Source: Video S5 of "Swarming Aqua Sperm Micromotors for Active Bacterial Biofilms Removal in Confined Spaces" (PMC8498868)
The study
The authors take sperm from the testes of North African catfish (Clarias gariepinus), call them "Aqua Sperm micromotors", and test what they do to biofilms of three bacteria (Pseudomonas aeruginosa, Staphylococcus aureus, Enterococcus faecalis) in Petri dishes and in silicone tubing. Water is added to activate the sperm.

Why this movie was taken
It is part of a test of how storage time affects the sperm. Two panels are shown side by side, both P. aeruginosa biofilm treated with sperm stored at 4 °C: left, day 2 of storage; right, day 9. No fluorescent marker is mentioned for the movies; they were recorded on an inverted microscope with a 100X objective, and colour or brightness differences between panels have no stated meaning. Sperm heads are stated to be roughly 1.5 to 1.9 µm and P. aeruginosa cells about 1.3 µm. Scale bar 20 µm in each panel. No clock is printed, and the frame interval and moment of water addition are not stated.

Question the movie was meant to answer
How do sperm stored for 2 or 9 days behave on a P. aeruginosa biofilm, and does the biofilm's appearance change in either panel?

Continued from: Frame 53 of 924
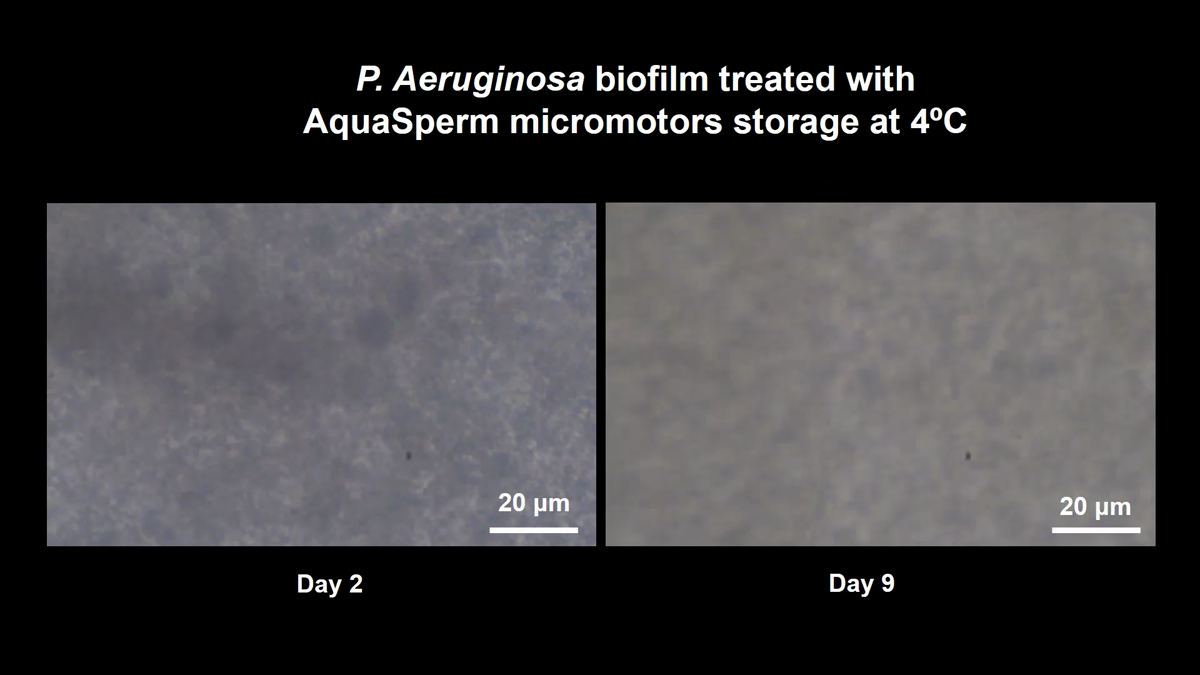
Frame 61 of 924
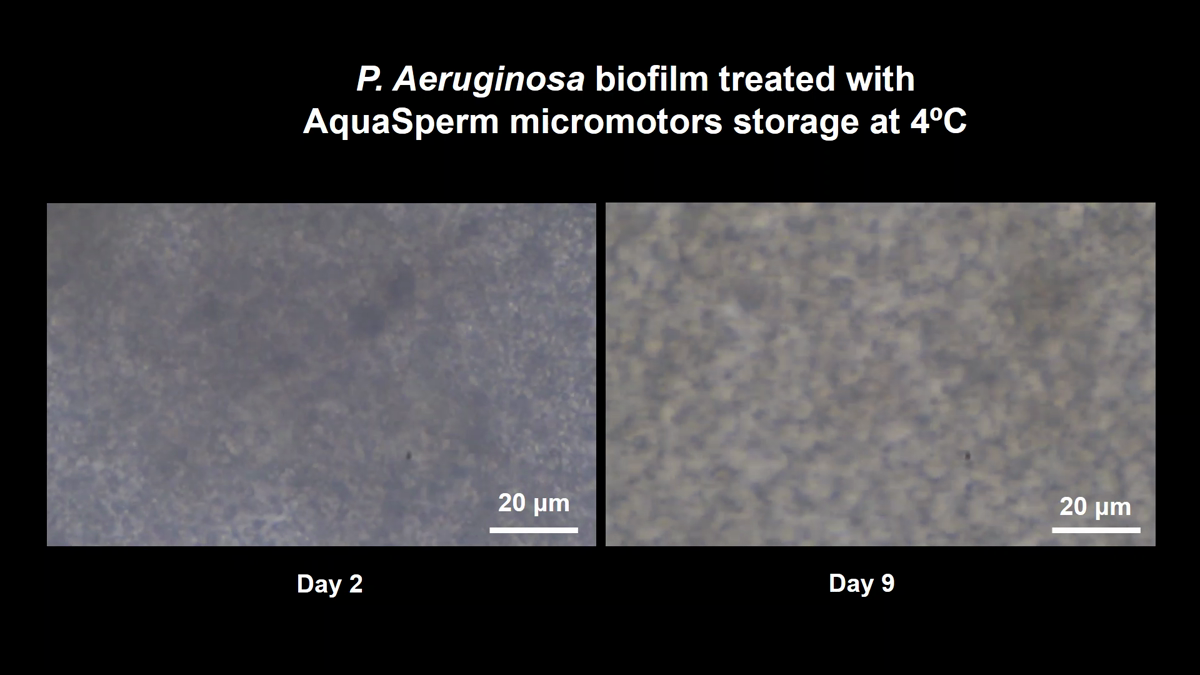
Neither biofilm is being visibly broken up, and no sperm head or beating tail is recognisable. The day 9 community regains a field-wide mesh of dark clusters and paler spaces, first drawn out along one direction, then settling into rounder grains. The same kind of mesh lay beside the dense mound earlier, so the even field was probably a moving, defocused view of intact biofilm, not dispersed bacteria. The mound does not return, which supports a change of view. A diffuse dark patch, roughly 15 µm wide, stays nearly in place and is probably a thicker aggregate. A smaller body several micrometres across becomes distinct, but looks too wide for a single sperm head.

In the day 2 panel, the long dark band gives way within a few frames to broad, faint shading, while the two large bodies shift only about 2 µm together and gain definition. This makes a fixed fold less likely; material at another height drifting away or defocusing fits better. The bacterial grain beneath stays continuous.

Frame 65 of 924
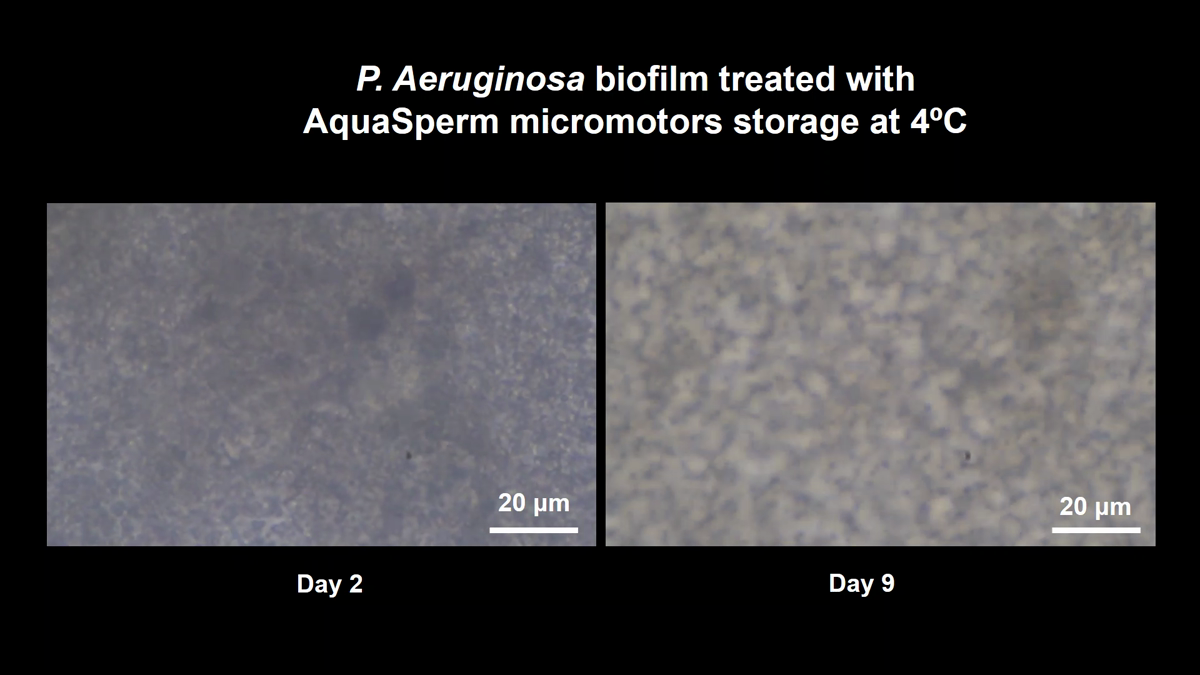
Neither biofilm is being visibly dispersed, and no sperm head or beating tail is recognisable. In the day 9 community, the dark clusters form a slightly coarser mesh with broader paler spaces, but the larger diffuse aggregate barely moves, so the layer has not slid away. Several pale spaces can be followed once the change has occurred, which fits a shift to another depth better than continuous stirring by flagella. Local rearrangement of loosely held bacteria, driven by liquid or by hidden sperm, remains possible.

The smaller body several micrometres across fades into the mesh within two frames, with no path away from its site. It probably left the focal plane; swimming off cannot be excluded, but is not shown.

In the day 2 biofilm, the two large bodies separate into clearer, rounded outlines while shifting only about 1 µm, consistent with clumps held near the layer. Their bacterial surroundings stay gap-free. Storage effects on motility remain unresolved.

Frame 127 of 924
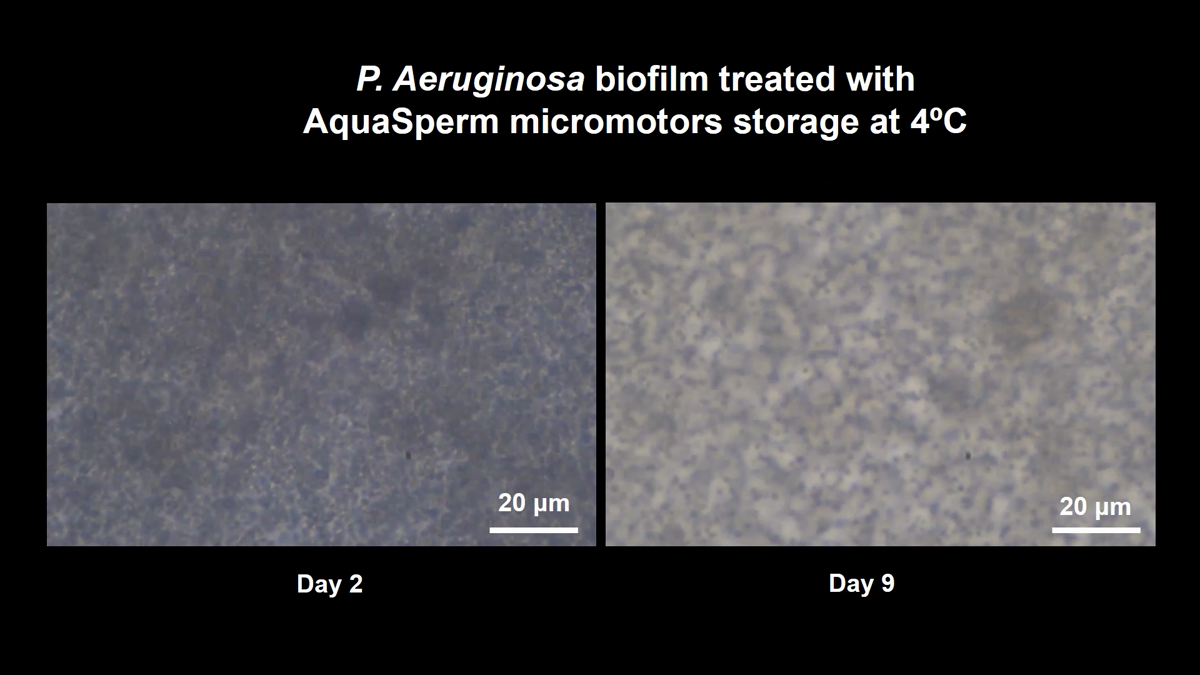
In both panels the fine grain now rearranges piecemeal while larger aggregates persist, so many of the small cells are probably loose rather than locked in matrix. In the day 2 panel the paired bodies drift only about 3 µm. For most of the interval the grain can be followed between frames: small patches shift by roughly 0.3 µm over two frames in differing directions, and the pattern is lost after about 16 frames. A stage shift would move all patches alike. Brownian motion, local flow or weak beating could cause this slow jostling. At the very end the light dims and the grain becomes harder to match from one frame to the next.

In the day 9 panel, dark dots about 1 to 2 µm across become distinct among the mesh about midway, then soften; they could be sperm heads or bacteria. Patches there shift by about 0.5 µm over two frames, also in differing directions, though blur makes comparison with day 2 unsafe. Two diffuse aggregates drift together by about 5 to 7 µm, mostly late, which fits passive carriage or stage drift.

My earlier notes assigned the grain to packed bacteria too firmly: sperm heads are nearly the same size, so a dense sperm layer could contribute. No tail is visible, and motility is possible at both ages but not demonstrated.

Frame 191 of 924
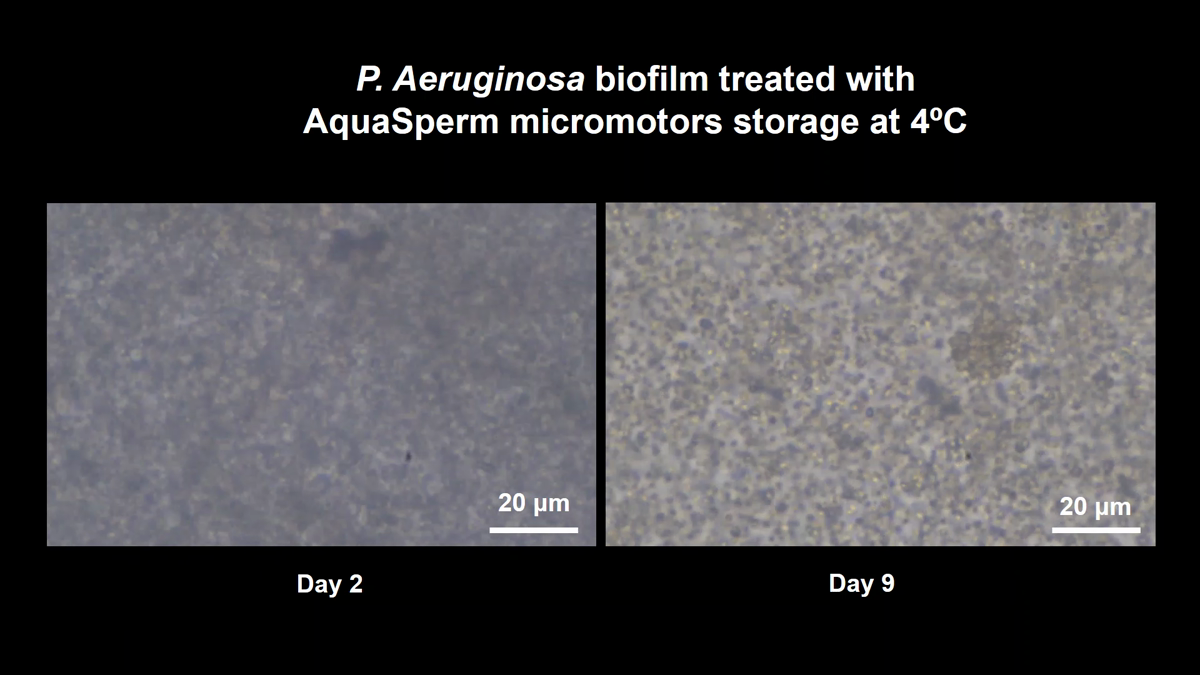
Small cells in both panels now change position too fast to follow. In the day 2 panel, the field jolts and blurs four times; between jolts the grain is replaced within two frames, where before it could be followed. The paired bodies, though displaced by about 16 µm, stay recognisable, so stage movement alone does not explain the lost pattern. This could be sperm starting to swim after handling, such as added water, but a new focal height showing a livelier layer remains possible.

The day 9 layer resolves into many separate rounded bodies, roughly 2 µm across, with paler gaps between them. They fit sperm heads better than rod-shaped *P. aeruginosa* and match the bodies in the study's movie of sperm in water, so much of this layer is probably sperm, though no tails are visible. The detail arrives across the whole field, so the gaps come from focus rather than fresh clearing, and the mesh I read as biofilm structure was probably these cells blurred.

The larger day 9 aggregate sharpens into a clump about 15 µm wide made of similar grains, possibly sperm and bacteria stuck together. It drifts about 11 µm while the smaller one moves about 4 µm, closing their spacing from roughly 23 to 15 µm. Stage drift alone cannot do that, so at least one is loose.

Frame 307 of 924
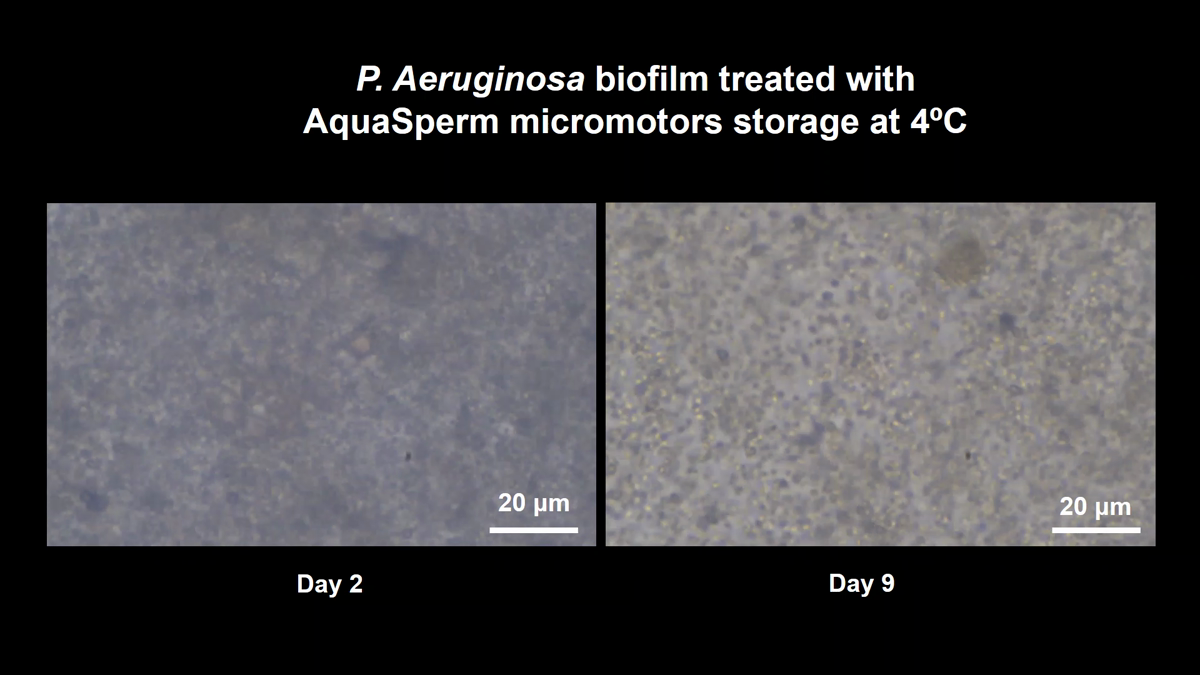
In the day 9 panel, the sperm-sized bodies rearrange almost completely within two frames, while the much larger clumps can be followed throughout. Blur or a moving view would affect both, so the small cells themselves are moving fast and without a shared direction. In the study's movie of sperm in water, the same bodies are early on just as impossible to match between frames, so rapid sperm swimming is the likeliest cause; swimming bacteria could contribute, and no tail or single path is resolved.

The clumps are loose in this lively suspension. The smaller one passes from one side of the larger, along or under its edge, to the other, changing from bent to elongated to compact, as a tumbling or flexible piece would. The larger holds roughly in place at first, then travels about 20 µm, with its biggest step last. A stage shift cannot swap their positions; pushing by sperm or swirling flow could. The larger also looks narrower, about 10 rather than 15 µm, through cell loss, rotation or focus. Wider paler spaces appear as bodies soften, so thinning is only possible.

The day 2 layer stays soft and gap-free, and its grain also largely changes within two frames. Its paired bodies fade into one diffuse patch displaced by about 8 µm, weakening my view that they were held in the layer.

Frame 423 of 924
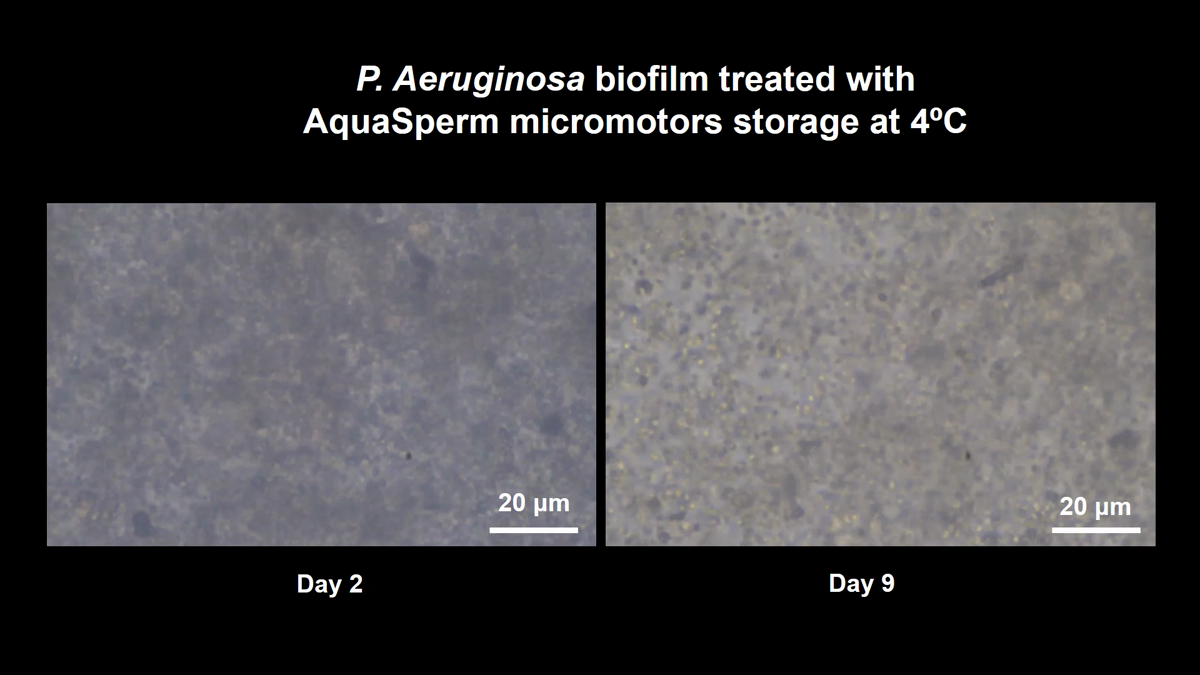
In the day 9 panel, the sperm-sized bodies are still exchanging places too fast to follow between frames, the liveliest motion so far, and loose aggregates are turned and carried among them. The smaller clump lengthens from compact to about 10 µm, tilts, swings upright again and ends as a narrow, oblique rod. It wobbles from side to side but works its way about 13 µm onward, while the larger clump drifts steadily away and leaves the field. Such turning suggests fluctuating local forces, as from swimming sperm or bacteria, more than one steady current; eddying flow could also do it. The sperm-sized bodies stay distinct on the side away from these clumps but soften around them, probably through uneven focus, so neither clearing nor cell loss is shown.

In the day 2 panel, the diffuse patch regains a narrower dark outline after drifting about 7 µm, while another dark body moves about 12 µm the same way. Their unequal travel suggests that at least one is not fixed in the biofilm. The layer remains gap-free. Its grain still changes quickly, though somewhat more of it now survives from frame to frame than before, perhaps the first slowing. No individual swimmer can be traced at either age.

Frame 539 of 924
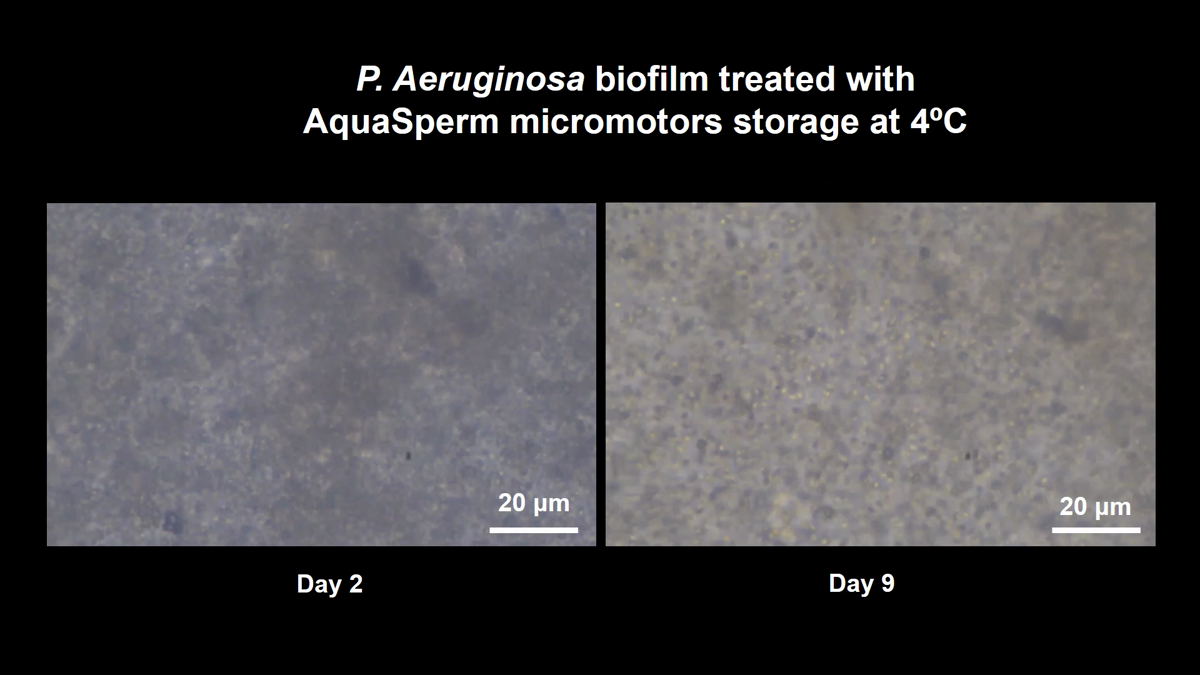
In the day 9 panel, the free clump of cells is still being turned by its surroundings. It travels about 18 µm, most of it early, then slows as it swings through horizontal and tilts the opposite way, bending and looking forked on the way. The much slower later travel while turning continues does not suit one steady current; local pushing by active cells, or eddies, fits better. The sperm-sized bodies still form a largely new pattern within two frames, about as fast as before. Steps this large and unshared fit swimming better than drift of cells glued into matrix, although single swimmers cannot be traced. The paler spaces seen earlier away from the clumps do not last, so they were not durable clearing.

In the day 2 panel, one dark body drifts steadily by about 7 µm while another moves only about 3 µm in a different direction, which a stage shift cannot produce. Broad shading spreads beside the latter, probably out-of-focus material, without a lasting gap in the layer. The grain changes at about the same pace as in the previous interval.

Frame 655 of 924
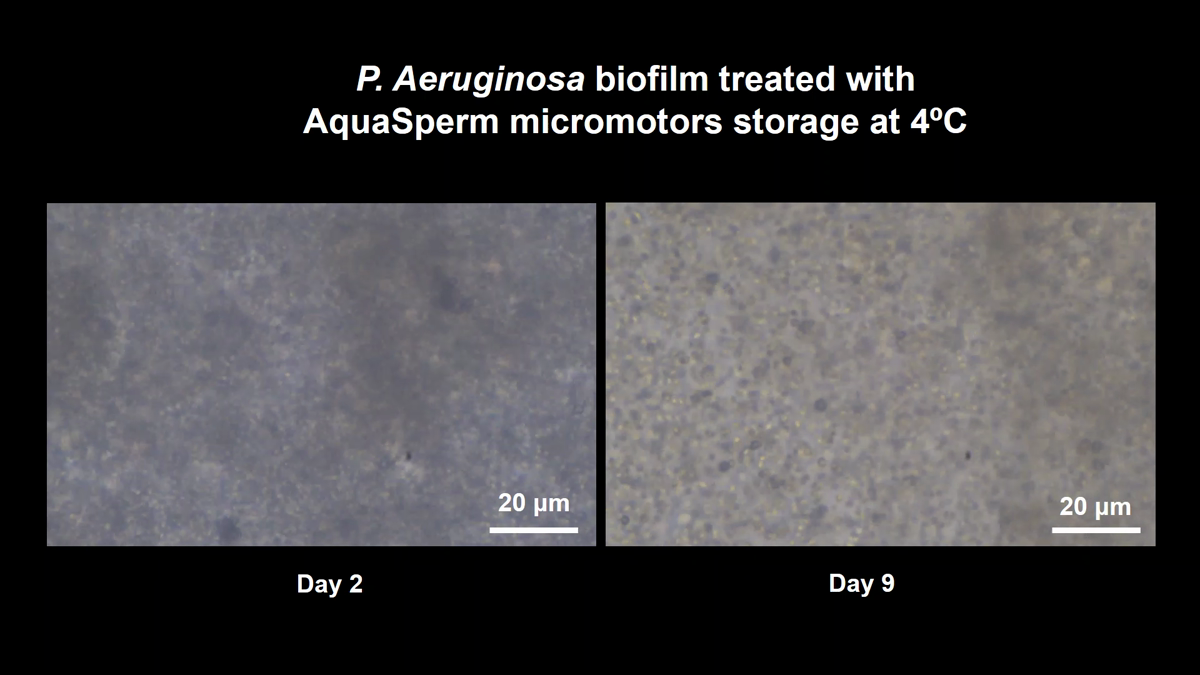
In the day 9 panel, the small cells begin to slow: the pattern of sperm-sized bodies is still mostly replaced within two frames, but more of it now survives than before. Those that can be followed drift mostly the same way as the free clump, so a slow current, or stage drift, is starting to show through the unordered motion. The clump goes from oblique to nearly upright, to horizontal, upright again and back to horizontal while drifting about 13 µm, and its centre barely moves late on. Turning with so little travel still suits uneven pushing by active sperm or bacteria, or local eddies. It fades at the end, probably by leaving focus, so breakup is not shown.

A broad dark shade, finally about 30 µm wide, spreads in beside it and obscures the sperm-sized bodies there, while those elsewhere stay distinct. It could be thick, out-of-focus material drifting in, possibly a mat of cells and matrix, but its detachment is not seen.

In the day 2 panel, the two dark bodies drift steadily the same way, by about 8 and 12 µm, suggesting slow carriage, perhaps with stage drift. The grain is also a little easier to follow than before, and the layer shows no lasting gap.

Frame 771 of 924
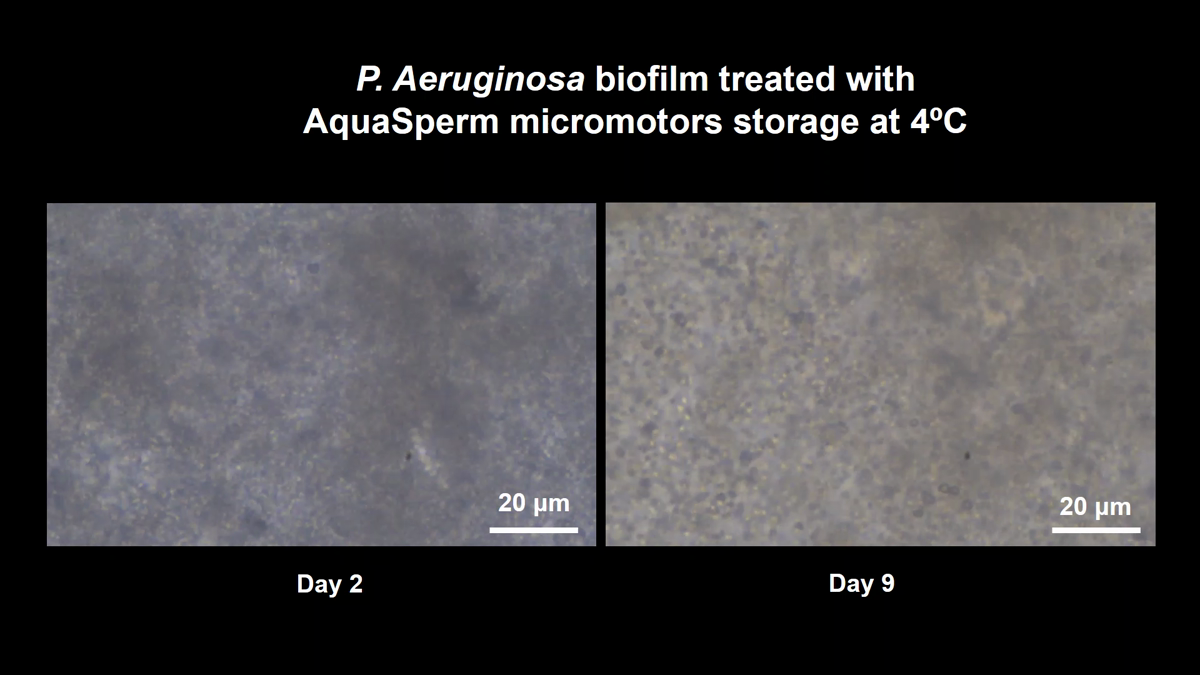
In the day 9 panel, the unordered motion of the small cells keeps slowing, so that one-way carriage now dominates. More of the sperm-sized bodies can be followed between frames, and these drift together at roughly 0.3 µm over two frames. Fading movement is what ATP-limited sperm would show, and Brownian motion should not fade, but tiring or oxygen-starved bacteria could do the same. The free clump regains contrast, which supports its earlier fading as defocus, not breakup. It lengthens with little travel, then moves about 15 µm and fades again. A pair of rounded bodies drifts about 30 µm in roughly the same direction as the advancing shade; unequal distances imply that the objects are loose or at different depths. The shade, probably overlying cells and matrix, obscures more of the sperm-sized bodies, so their loss there is not clearing.

In the day 2 panel, two dark bodies drift about 5 and 6 µm the same way. The grain stays gap-free and changes at about the earlier pace. A pale slit about 14 µm long appears late in the dark band; it could be a gap between aggregates or a focus effect. No individual swimmer can be traced at either age.

